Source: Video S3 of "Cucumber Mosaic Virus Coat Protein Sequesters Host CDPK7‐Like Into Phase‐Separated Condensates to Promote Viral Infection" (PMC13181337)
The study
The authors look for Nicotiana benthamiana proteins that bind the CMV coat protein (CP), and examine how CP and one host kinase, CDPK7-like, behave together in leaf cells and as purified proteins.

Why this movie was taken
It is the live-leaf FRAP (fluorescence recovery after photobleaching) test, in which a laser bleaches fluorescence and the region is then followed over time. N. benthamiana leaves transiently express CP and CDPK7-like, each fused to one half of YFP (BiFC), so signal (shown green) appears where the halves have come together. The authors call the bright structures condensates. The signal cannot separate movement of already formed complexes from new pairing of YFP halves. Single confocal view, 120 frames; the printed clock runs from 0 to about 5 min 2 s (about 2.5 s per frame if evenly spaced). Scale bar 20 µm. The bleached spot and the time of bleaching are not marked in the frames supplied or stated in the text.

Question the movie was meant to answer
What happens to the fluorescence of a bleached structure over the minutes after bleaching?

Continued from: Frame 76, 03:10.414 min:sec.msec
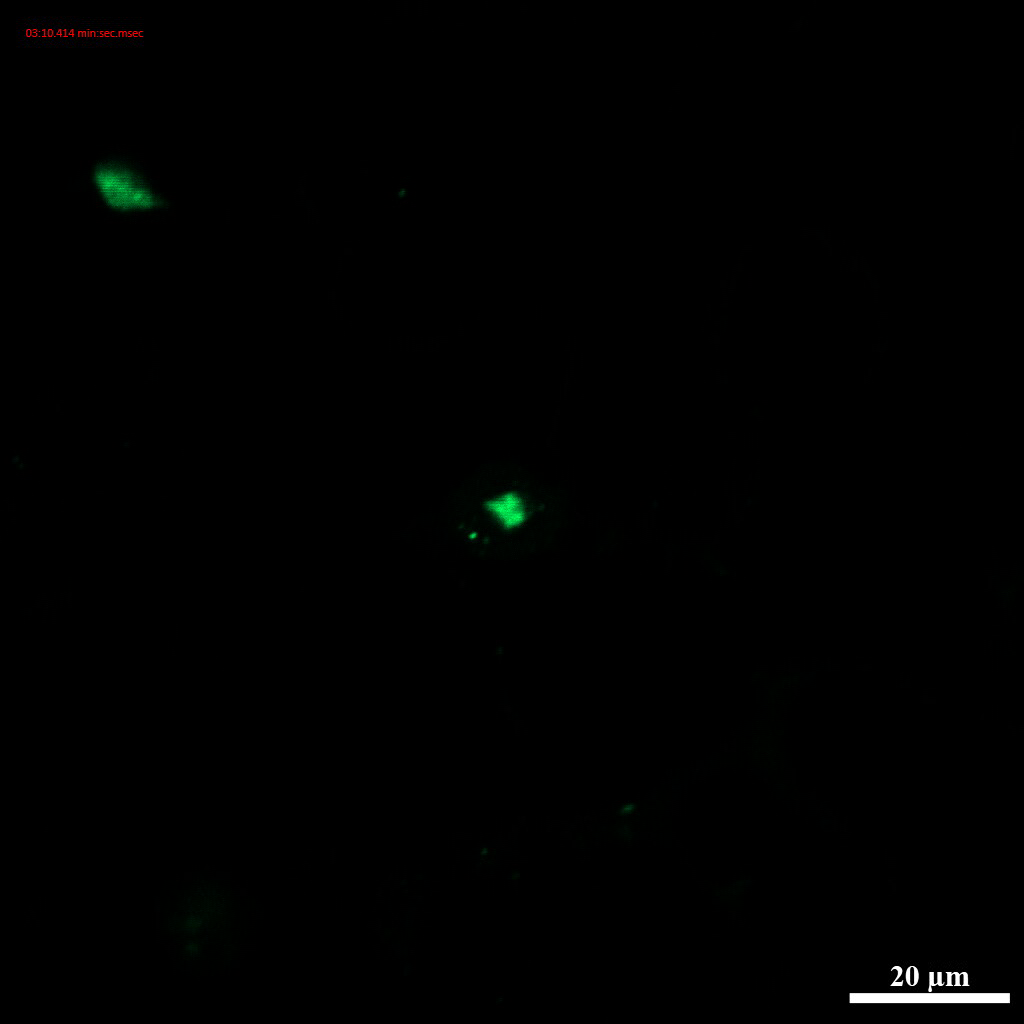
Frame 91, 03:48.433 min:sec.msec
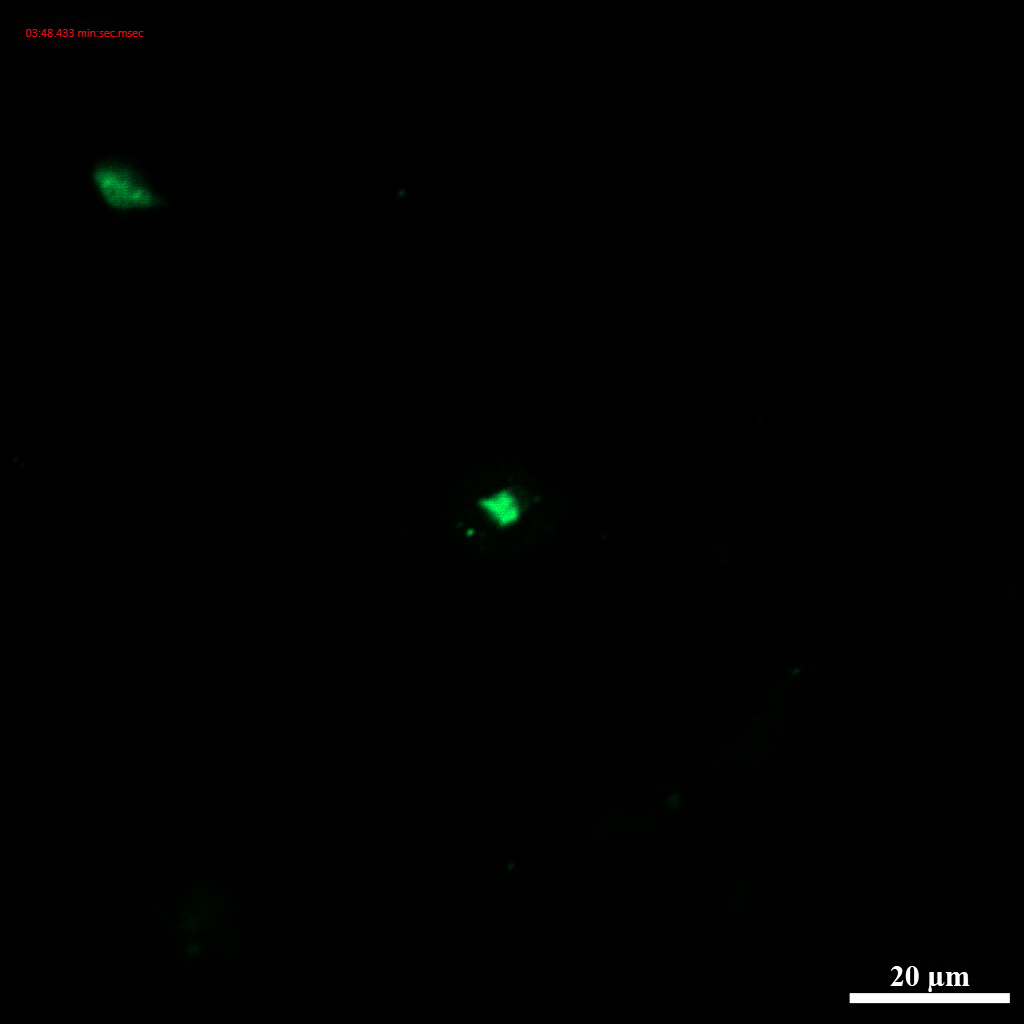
The bleached body gains CP-CDPK7-like signal only slowly here: it holds nearly level for most of the interval and ends about 7% brighter, while the mottled patch dims by more than a tenth. The slowing coincides with movement of the oval, so it may reflect a change in focal plane as much as slower exchange.

The body moves gradually by about 0.8 µm, its neighbouring puncta shift the same general way by unequal amounts, and the patch stays nearly put. The brightest punctum dims by about a third, while the small one on the opposite side of the body stays at its recent brighter level. This fits the oval tilting, one side leaving the focal plane. Nothing fuses or rounds up.

In the cytoplasm, the bright punctum runs on for about 5 µm in the first 5 s along a faint band, probably a thin strand or layer of cytoplasm, then blurs. Another is present near the band's far end within 8 s and lingers there for about 30 s, while others come and go between views. Carriage by actomyosin streaming, with pauses, is likely, and none is seen reaching the bleached body.

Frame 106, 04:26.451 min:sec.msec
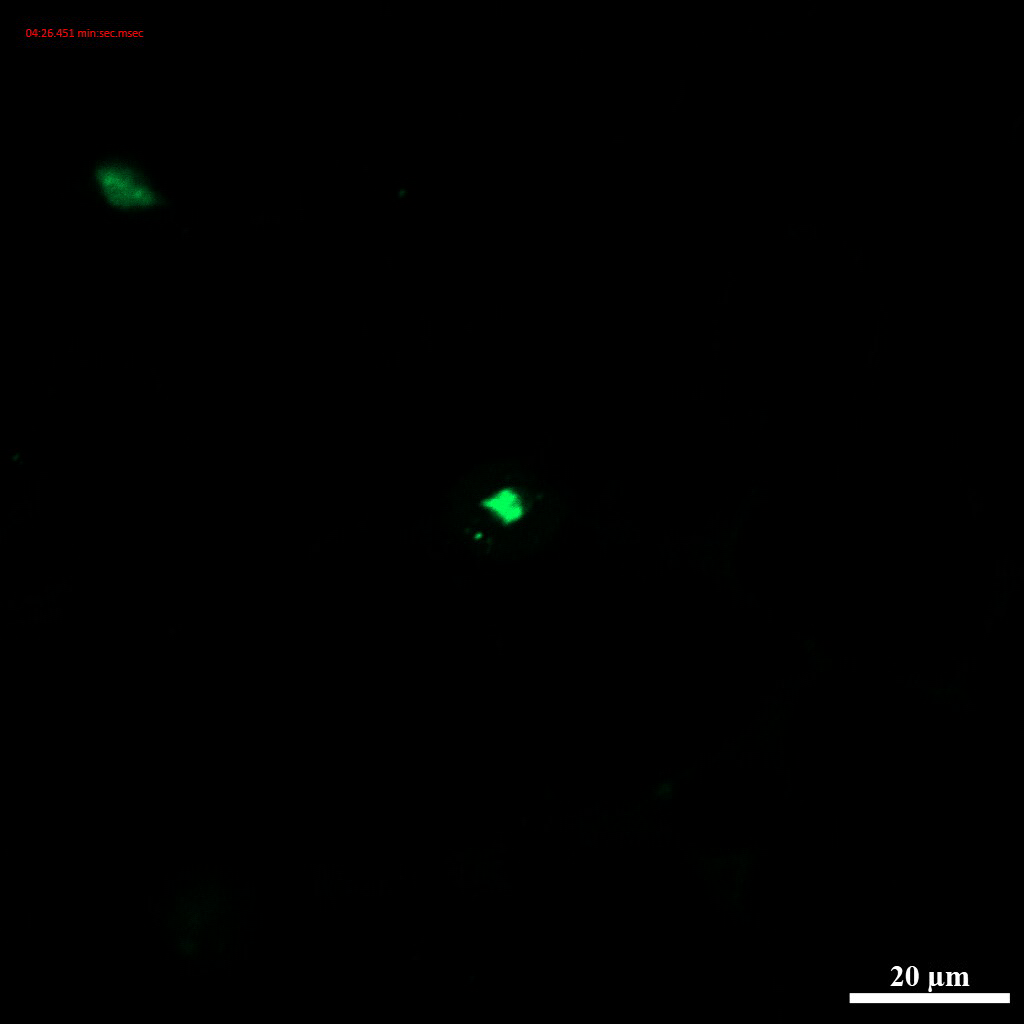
The bleached body gains CP-CDPK7-like signal faster than in the preceding interval: it becomes about 12% brighter, nearly all of it in the first 20 s, then levels off as roughly a third of it reaches detector saturation. The mottled patch dims by about 15%. Gradual release of bleached complexes, or slow delivery of fluorescent ones, could produce the rise. However, the brightest neighbouring punctum brightens by about a fifth over the same interval, so the oval has probably tilted partly back into focus, and that would lift the body too. Saturation means the levelling off cannot be read as complete recovery.

The body shifts about half a micrometre, and the brightest punctum about 1 µm, mostly in the first 20 s. They remain separate, without fusion or rounding.

In the cytoplasm, a faint punctum, if the same one throughout, creeps about 1 µm in 8 s, then covers roughly 8-9 µm in the next 10 s before coming to rest. That burst again favours actomyosin-driven transport, and it does not lead to the bleached body.

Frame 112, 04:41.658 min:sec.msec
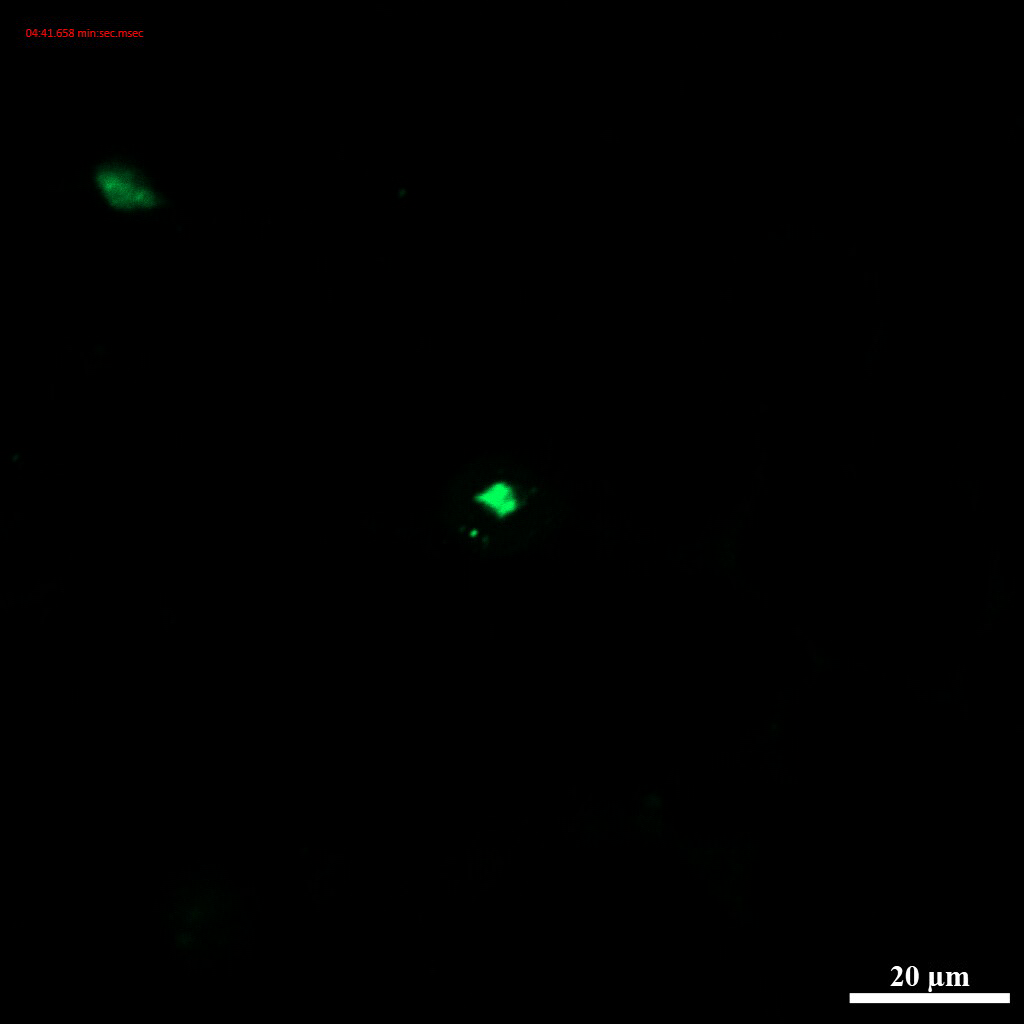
The bleached body holds the brighter CP-CDPK7-like signal it had reached, with no clear further gain over these 15 s, while the mottled patch stays about constant. Because the brightening persists as the body keeps moving, a momentary focus flicker is a less likely cause, but a lasting tilt is not excluded. Near saturation, slow exchange could still be continuing unseen.

The body moves gradually by about 1 µm, and the brightest punctum by only about half as much in broadly the same direction. The dimmer puncta follow by intermediate amounts and the patch stays put, a pattern that fits the oval drifting with a slight rotation, as a nucleus tugged by the cytoskeleton might. Nothing fuses or rounds up.

In the cytoplasm, a faint punctum creeps about 2 µm in the first 8 s and then nearly stops, while another appears in only one view, probably crossing the focal plane. This again suggests intermittent streaming, with no visible delivery to the body.

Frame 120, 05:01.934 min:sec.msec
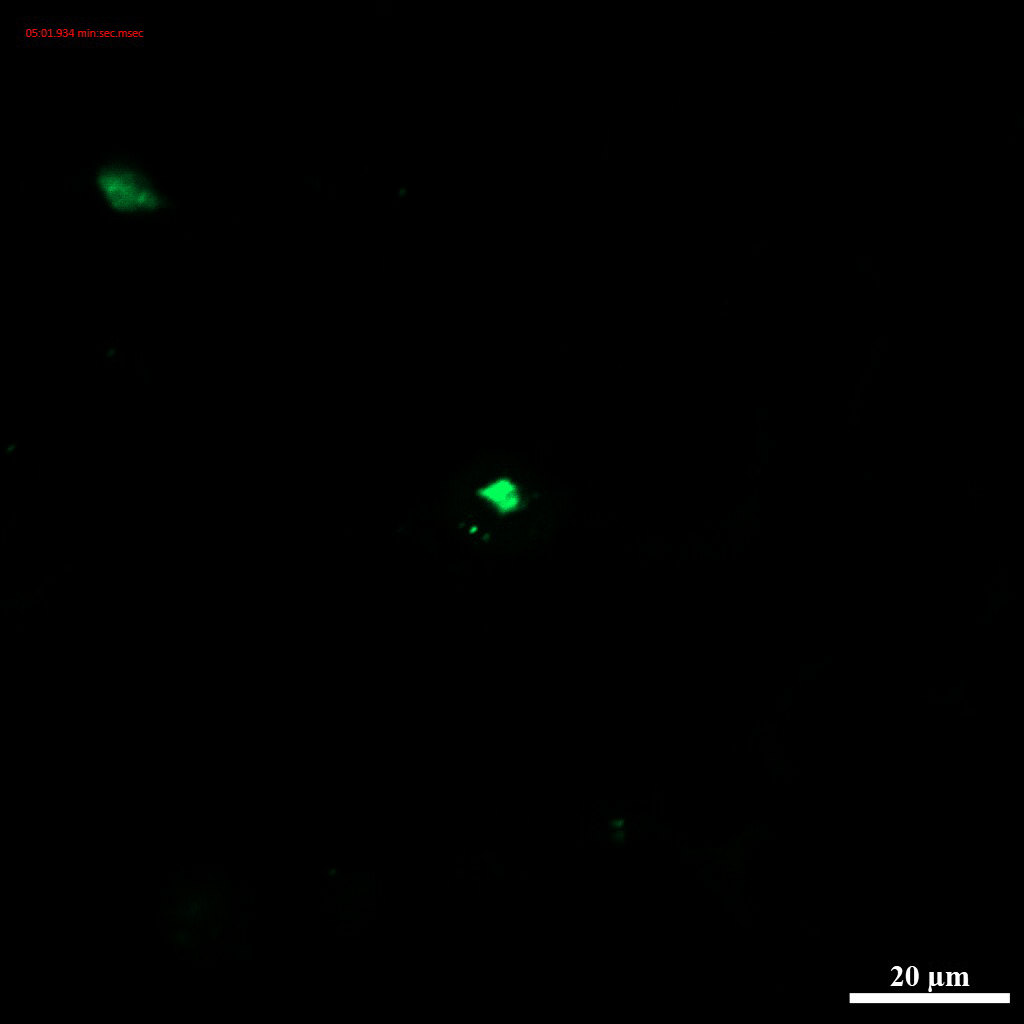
The bleached body ends the recording with its CP-CDPK7-like signal still high and partly saturated, showing little gain over these last 20 s, while the mottled patch brightens by about 5%. Across the movie the body recovered a substantial part of its fluorescence: a quick start, then a climb sustained for about 4 min with one slow stretch as the oval moved, then a level stretch. Its summed signal is now about 55% of the clipped starting value, up from about 20%, so the visible recovery is incomplete, although fading elsewhere means exchange may have gone further. Exchange with unbleached complexes probably contributes, but tilting and return from a dark YFP state remain possible. Saturation prevents a mobile fraction from being estimated. The angular outline and lack of fusion argue against a freely flowing droplet, though not against exchange.

The body and brightest punctum move together by about half a micrometre, again fitting movement of the whole oval.

In the cytoplasm, a faint punctum lingers for about 13 s or more, then a brighter close pair appears about 3 µm away and travels about 2-2.5 µm in the last 2.5 s. Streaming probably carries the pair, though its identity with the lingering punctum is uncertain. Another isolated punctum stays put.

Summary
CMV coat protein and CDPK7-like are brought close enough in these leaf cells for their YFP halves to join. The complexes gather in an angular body with separate puncta around it, inside a faint oval that is probably a nucleus, and small puncta also lie in the cytoplasm.

The complexes held their arrangement until about 5 s. Between 5.1 and 7.9 s the laser bleached the body and some neighbouring puncta, and the oval's diffuse signal fell to less than half. The body brightened quickly for some 8 s, climbed steadily to about 3:08, paused while the oval moved, rose again to about 4:08 and then stayed level and partly saturated to 5:02. The mottled patch faded by about half by 4:26, and an isolated punctum and the second oval also faded by about half, so greater detection sensitivity did not cause the rise. The patch brightened slightly at the end, so focus changed as well as scanning bleaching it.

The body moved about 4 µm overall without fusing or rounding up. Cytoplasmic puncta moved intermittently, probably by actomyosin-driven streaming.

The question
The bleached structure regains a substantial part of its fluorescence, through a slow climb lasting about 4 min rather than an early plateau. The loss lies between 5.069 and 7.927 s. The signal at the body's centre then rises about threefold, with steps visible at 45.945 s, 1:24, 2:02, 2:40 and 4:26. The body's summed signal goes from about a fifth of the clipped starting value to about 55%.

The movie answers partly. The direction is clear for this one body, but the true extent and half-time are not, because the signal was saturated before bleaching and partly saturates again, and everything else fades meanwhile. Exchange with unbleached complexes, including those out of focus, is likely. The oval's visible haze holds only about an eighth of what the body gains and does not fall during the long climb, so it would have to be refilled. Reversible YFP darkening, which in GFP acts over seconds (PMC4169462), fits the quick start better than the minutes after. New pairing is not strictly excluded but is probably too slow, since split fluorescent proteins of a related type mature over tens of minutes (PMC5871787). Tilt and focus could contribute, most clearly after 3:48. Recovery alone does not prove a liquid condensate, and the angular outline argues against a freely flowing one.

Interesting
First, the puncta lost above the body at 7.9 s return only as faint spots, much dimmer than before, although the body recovers strongly. Small puncta may exchange less, or may have left focus; confidence is low to moderate. Bleaching single puncta and half of a body, with z-stacks and unsaturated detection, would compare them.

Second, the line between the body and brightest punctum swings about 24° by 5:02, and their spacing dips from about 5.5 to 4.9 µm near 4:08 before returning. The body itself turns about 10° in the same sense, and puncta on opposite sides brighten and dim at different times. Rotation and tilt of the oval as a unit are therefore partly supported, with some movement within it. The displacement is secure, its cause is not. Nuclear-envelope and nucleolar markers, with actin inhibition, would separate the two.

Third, cytoplasmic puncta creep, pause and run several micrometres. One can be followed along a strand for about a minute, covering roughly 14 µm. They could be complexes riding on organelles or in the streaming cytoplasm. Movement is well supported, cargo identity unknown. Organelle markers and latrunculin B, with unfused YFP-half controls, would test this.

